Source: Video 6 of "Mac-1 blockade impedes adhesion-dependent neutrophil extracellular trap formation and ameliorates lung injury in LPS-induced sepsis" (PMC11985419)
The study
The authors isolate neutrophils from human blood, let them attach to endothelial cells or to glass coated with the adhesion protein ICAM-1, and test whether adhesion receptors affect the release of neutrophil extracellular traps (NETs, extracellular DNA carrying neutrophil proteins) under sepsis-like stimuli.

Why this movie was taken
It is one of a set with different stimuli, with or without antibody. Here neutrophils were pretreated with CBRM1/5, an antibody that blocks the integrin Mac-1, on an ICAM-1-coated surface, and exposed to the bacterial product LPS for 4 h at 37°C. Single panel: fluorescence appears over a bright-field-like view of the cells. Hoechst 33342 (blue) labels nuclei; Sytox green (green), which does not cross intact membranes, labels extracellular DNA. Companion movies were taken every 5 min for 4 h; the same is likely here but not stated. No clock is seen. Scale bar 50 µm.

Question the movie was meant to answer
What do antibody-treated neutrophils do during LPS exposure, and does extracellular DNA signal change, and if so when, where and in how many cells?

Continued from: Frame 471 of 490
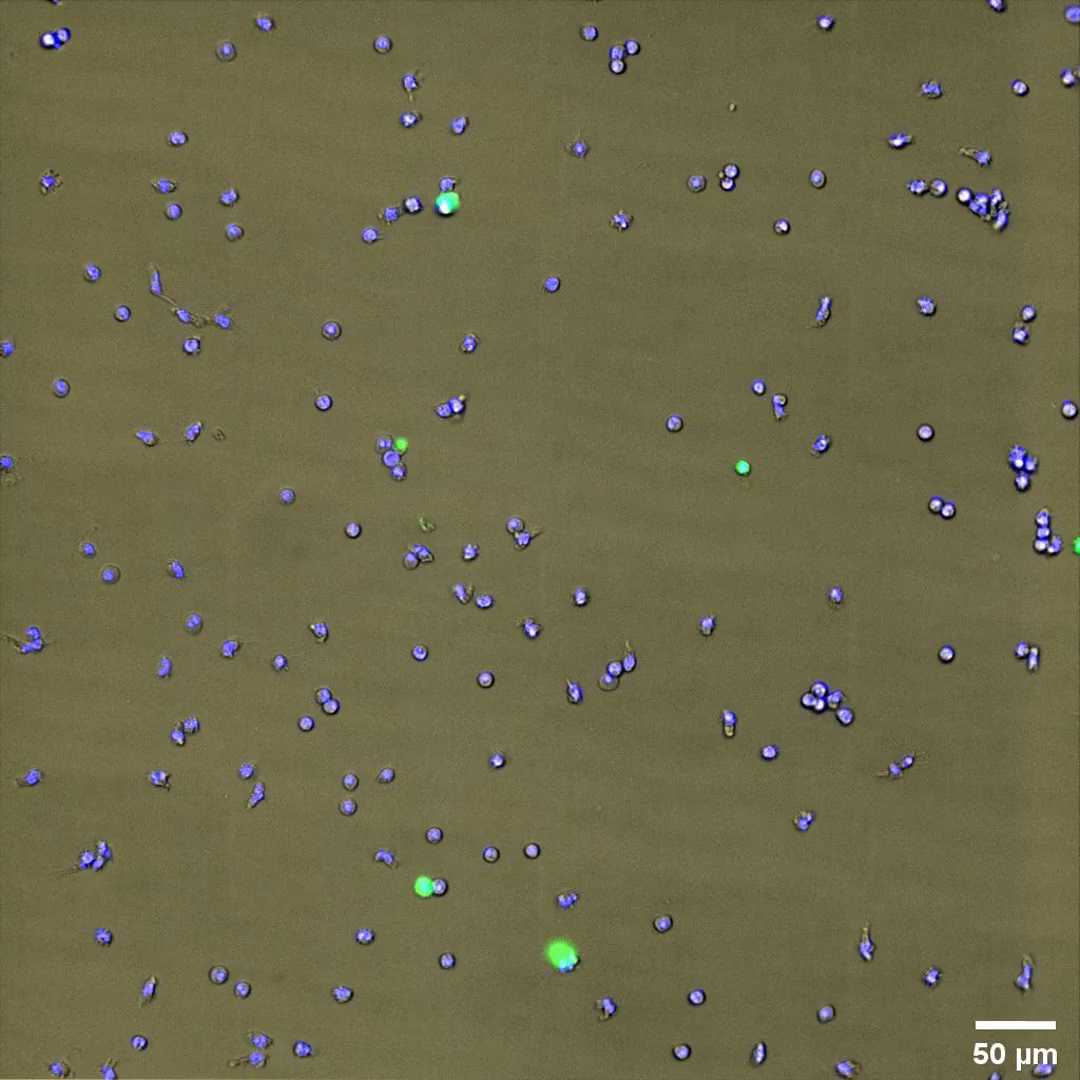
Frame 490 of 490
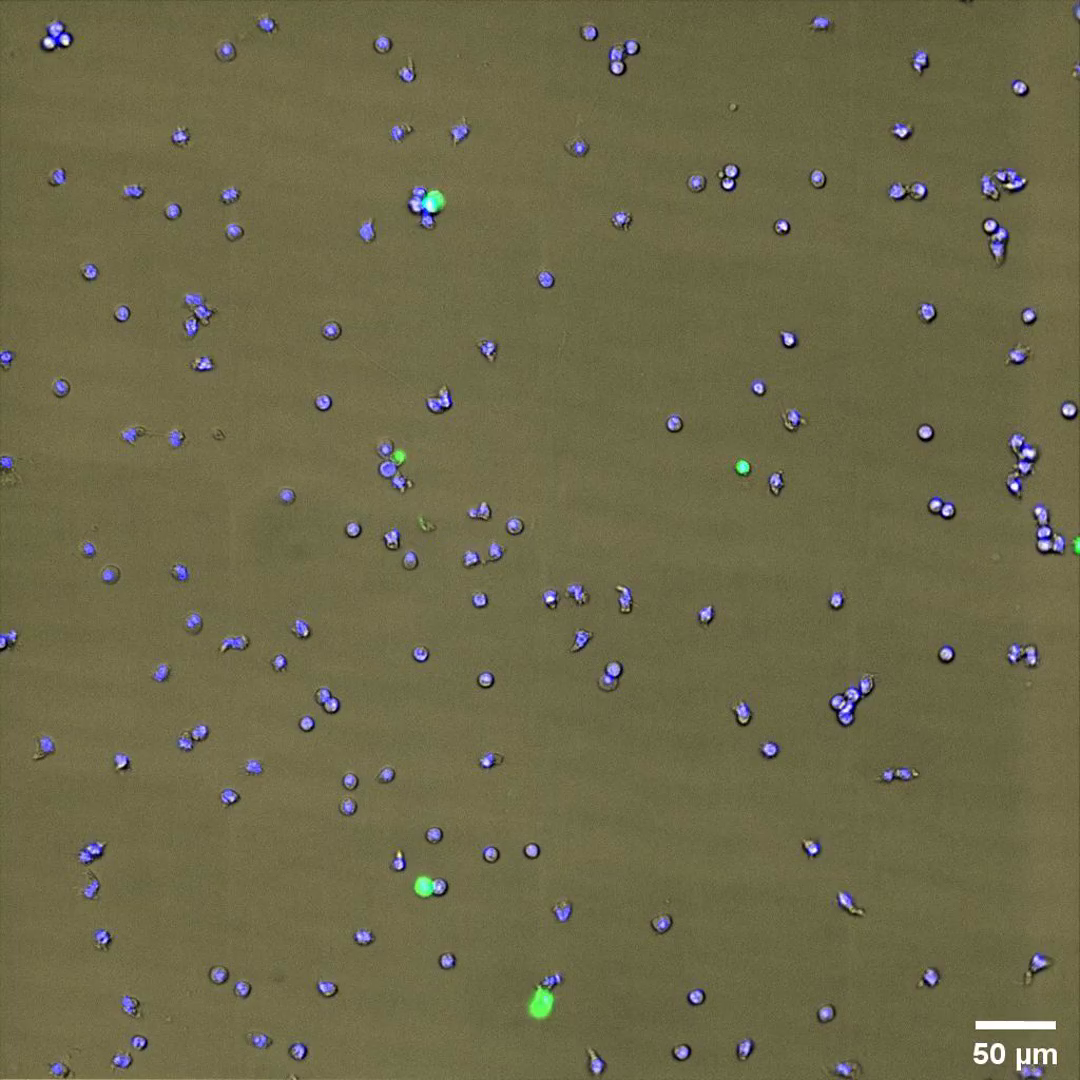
The neutrophils end the recording, at a likely 240 min, mostly intact, with just six Sytox-positive cells among well over a hundred. Only a little over half still move more than 2.5 µm per update, whereas nearly eight in ten did in the first hour; the rest sit round and parked. In the last update the sixth cell's DNA mass moved about 34 µm and elongated slightly. The attendant neutrophil, formerly on its leading side, now trails it with ragged protrusions, so pushing is plausible although the step itself was not captured. No DNA strand was left behind, so the mass is cohesive: a ruptured, swollen cell or a compact NET.

Three intact neutrophils press around the third dying cell, as at several recent updates, without visible engulfment. The rounded neighbour of the first corpse has stayed in contact for over an hour, the one lasting contact here. Similar Sytox-negative groups persist elsewhere, so a specific attraction to death is unproven.

Under Mac-1 blockade, then, adhesion and crawling survived LPS but motility declined, and membrane failure was sporadic, with at most one small NET candidate. LFA-1 probably supports this adhesion. Whether the antibody suppressed NETs depends on matched controls; LPS alone may also be a weak trigger, and reports conflict (PMC5423591).

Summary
Human neutrophils grip ICAM-1 through β2 integrins. Throughout likely 240 min of LPS (assuming 5 min per image), many crawled, drew out and released tails, and formed mostly transient groups despite CBRM1/5. LFA-1 probably supplied the grip, though incomplete Mac-1 blockade is possible. The population slowed: cells staying within 2.5 µm per update rose from just over a fifth in the first hour to more than four in ten at the end.

Membrane failure was sporadic. Sytox entered one cell by about 5 min, a second at about 50, and a third weakly from about 65 as its nucleus swelled. Two more leaked at about 90–95 min. A sixth blistered at about 140 and leaked from 145. Its lobe and core expanded from about 13 µm long at 165 min to 20 µm by 210 (brightening may contribute), then moved with a crawling neighbour against them. From about 180 min, neighbours also moved the third corpse. Neither left DNA strands.

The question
Partly answered. Antibody-treated neutrophils remained overwhelmingly intact: no clear Sytox signal in frame 1, two bright cells plus a faint one in frame 131, five in frame 250, six in frames 369 and 490, among about 180 nuclei. Positive cells were scattered, and no wave of death spread from them. Only the sixth (frames 299–421) reached the size of released DNA in the companion PMA movies, where roughly half the cells formed rounded discs or clouds, mostly 14–25 µm, with or without CBRM1/5. Those movies also lack long strands, so strand-free DNA does not exclude a NET; its later movement as one mass leaves both a ruptured cell and a compact NET possible.

The companion LPS-only field also ended with only about 3% Sytox-positive objects (17, including fragments, among roughly 500 crowded nuclei), none as large as the sixth; the unstimulated field had one cell and two small fragments. These single, unmatched fields therefore show no clear suppression by the antibody. LPS-driven NET formation depends on adhesion in other work (PMC6781793), so replicate, density-matched and isotype-antibody movies are needed. Sytox also marks dead cells.

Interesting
1. Live neutrophils moved dead ones, up to about 38 µm per likely 5 min step, and one Sytox-negative group travelled over 80 µm. Movement is certain; pushing or towing is likely. This could redistribute DNA or precede engulfment. Faster imaging with membrane dye, and blocking cell–cell adhesion, would test the mechanism.

2. Parking accumulated: about 20 of 180 cells held position from 30 to 60 min, and about 60 from 210 to 240, nearly all Sytox-negative. They may be exhausted, early apoptotic or differently primed. The LPS-only field slowed less, but its density differs. Tracking with annexin V, a caspase reporter and fresh chemoattractant would help.

3. Deaths differed: the first cell's DNA widened slowly inside its outline, the third swelled and leaked slowly, a trio member swelled, leaked suddenly, then contracted, and the sixth blistered first. Another trio member stayed broad and pale for about two hours without leaking, so swelling alone did not commit it. Separate lytic routes are plausible, with low confidence from so few cells. Citrullinated histone and elastase staining, with PAD4, gasdermin D or MLKL inhibitors, could separate them.

